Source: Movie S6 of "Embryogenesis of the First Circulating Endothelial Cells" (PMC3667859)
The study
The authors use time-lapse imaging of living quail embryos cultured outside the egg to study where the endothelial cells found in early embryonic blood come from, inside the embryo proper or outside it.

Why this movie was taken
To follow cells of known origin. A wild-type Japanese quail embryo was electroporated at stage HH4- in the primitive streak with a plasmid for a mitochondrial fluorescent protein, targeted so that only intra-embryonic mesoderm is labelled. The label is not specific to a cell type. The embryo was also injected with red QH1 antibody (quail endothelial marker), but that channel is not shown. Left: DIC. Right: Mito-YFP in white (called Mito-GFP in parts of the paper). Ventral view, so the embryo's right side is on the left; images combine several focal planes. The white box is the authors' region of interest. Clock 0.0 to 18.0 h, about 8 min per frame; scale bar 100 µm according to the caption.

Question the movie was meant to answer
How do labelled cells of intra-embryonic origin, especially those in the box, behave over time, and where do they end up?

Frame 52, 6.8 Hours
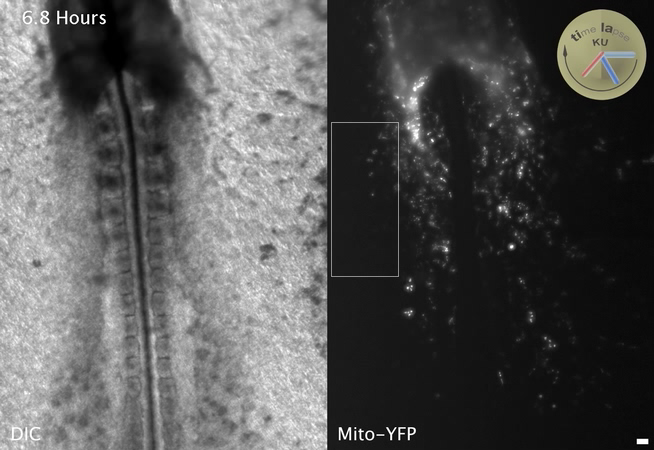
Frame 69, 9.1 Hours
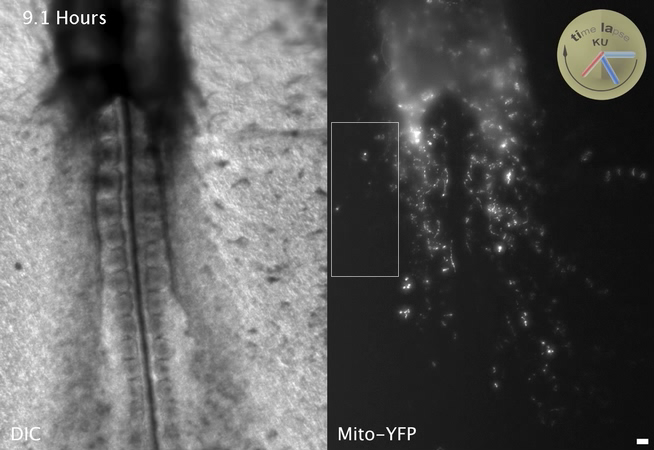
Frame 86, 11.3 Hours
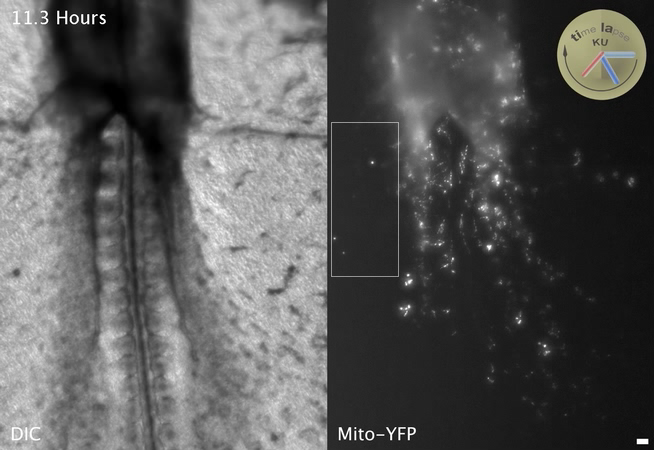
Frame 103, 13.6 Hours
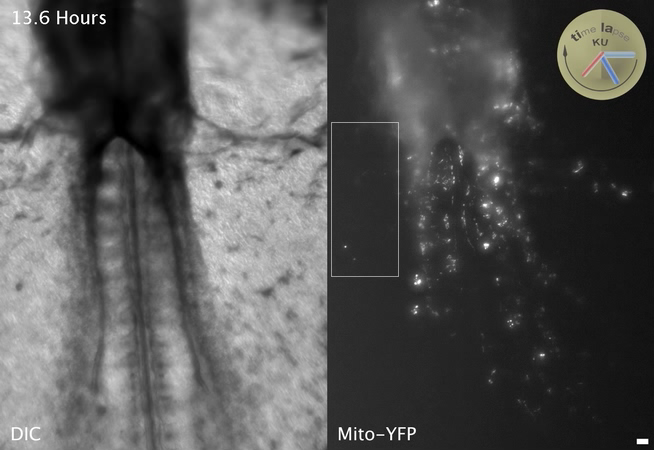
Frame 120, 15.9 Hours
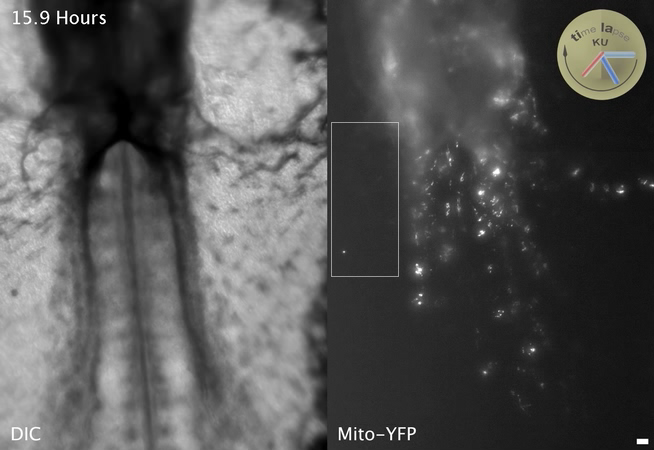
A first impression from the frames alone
Streak-derived cells of the lateral plexus leave one at a time by jump, pause and loss while neighbours stay. Seen: after hours of slow shared drift, single cells change place within one or two frames (about 7.9 and 10.1 h) or vanish (about 9.2, 10.9, 12.8 and 15.6 h), while other box cells and a nearby DIC speck do not jump with them. Established: crawling and tissue shear displace neighbours gradually and together. Inference: cells of intra-embryonic origin detach singly, move in a lumen, lodge briefly and are carried off. The spread of departures over about 8 h suggests individual release rather than a washout when circulation starts. Links between frames are not proven, and single losses could be death or a local focus change.

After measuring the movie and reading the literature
Labelled embryo cells jump, pause, then vanish singly
In one quail embryo, a handful of rounded cells that came from the embryo itself abruptly shift place or vanish one at a time around the start of blood flow, which the authors already report as vessel-lining cells entering the blood.

What could not be tested comes first. The movie has no QH1 channel, no separate focal planes and no view of flow, so cause, lumen and entry into blood are not shown by it. No independently tracked repeat was found in the 4 other movies opened.

What is seen is real. Beside the right somites, a few labelled cells spread and drift together for hours. From about 7 h some round up and brighten. Between 7.9 and 15.6 h, seven 8-minute steps each remove a spot from its place. In two of the seven a similar spot appears 45-53 pixels away. Tissue moves 1.8 pixels or less at all nine steps tested; a shared recoil at frames 62-65 is a different event. With one threshold, the detector finds four real losses in 105 spot-steps in the box, after two recoil hits are removed, against one in 783 in control regions. That one is not a cell loss by eye. The detector misses three of the seven, which rest on inspection and coordinates.

Some measurements speak against a clean story. At a lower threshold one control region also gives two losses and an appearance; the appearance is a dim spot brightening in place for one frame. Plane selection could therefore explain a dim loss, such as the last.

The best account is the authors' own: cells of endothelial lineage round up, are displaced by early flow, pause, and leave. The paper defines this behaviour, describes it for this box, and shows five of these seven steps in Figure 6 with QH1 panels. The Movie S6 legend says most box cells are abruptly lost. The finding is already in print from this movie.

Two parts of the first reading go too far. 'Carried off' fails for two spots that lodge at the lower left, one to 15.4 h and one to the end, the latter moving with the tissue. Their origin is unseen. And seven steps from a few cells, some being arrival and later loss of one spot, cannot separate individual release from washout while flow strengthens.

Small residues remain: one cell is round for about two hours before leaving, and both large jumps exceed the quoted 20-50 micrometres under either scale bar, though the bars disagree about threefold. The nearest other paper opened, PMC3195083, disputes intra-embryonic origin and describes no live departures in the passages read.

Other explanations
1. Focus or plane-selection change. Against: neighbours stay sharp, full-thickness stacks, and displaced spots turn up elsewhere in 2 of 7. For: composites use algorithm-selected planes, and a dim control spot flickers in place at frame 78. Could explain a dim loss such as frame 118. About 6% as the main cause.
2. Death or breakup. For: round, condensed signal for up to about 2 h. Against: no fragments at the old place; similar spots elsewhere. A dying cell could still be swept off. About 8%.
3. Shear or drift. Against: 1.8 px or less at 9 of 9 steps. About 1%.
4. Labelled blood cells or macrophages. The label is not cell-specific, and QH1 also marks blood-lineage cells (established knowledge). Same movement, different identity. About 10%, overlapping with the main account.
5. Debris. Against: the early box cells are spread and followed from the start. The two lower-left spots, however, have no seen origin. About 2% overall.

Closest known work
PMC3667859 (source, opened in passages and two long stretches): same specimen, same events, same reading. Left over as new: the drift and control counts, and the two lodged spots.
PMC3195083 (opened, passages): chimeras, concludes circulating endothelial cells are extra-embryonic only; conflicts on origin; no live departures in the passages read.
PMC2939056 (opened, passages): Tie1 quail vessel assembly with rudimentary flow in the lateral network; no departures in the passages read.
PMC4610218 (not opened, abstract only): zebrafish endothelial division in sprouts.

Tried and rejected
Splice: frames 67 and 68 differ little overall, but the box changes and no event falls there. Shared recoil at frames 62-65 gives 2 false losses in the detector and was excluded. Control 'loss' at frame 120: I first called it an edge hit; with a wider region it remained, and by eye it is a bump beside a clone. One lodging site used twice: same y, but about 24 px apart against the DIC speck, unresolved. Spot lost at frame 70 being the edge spot of frame 76: equal brightness, six frames unseen, not provable. S4 lateral spots: sampled too sparsely to call events.

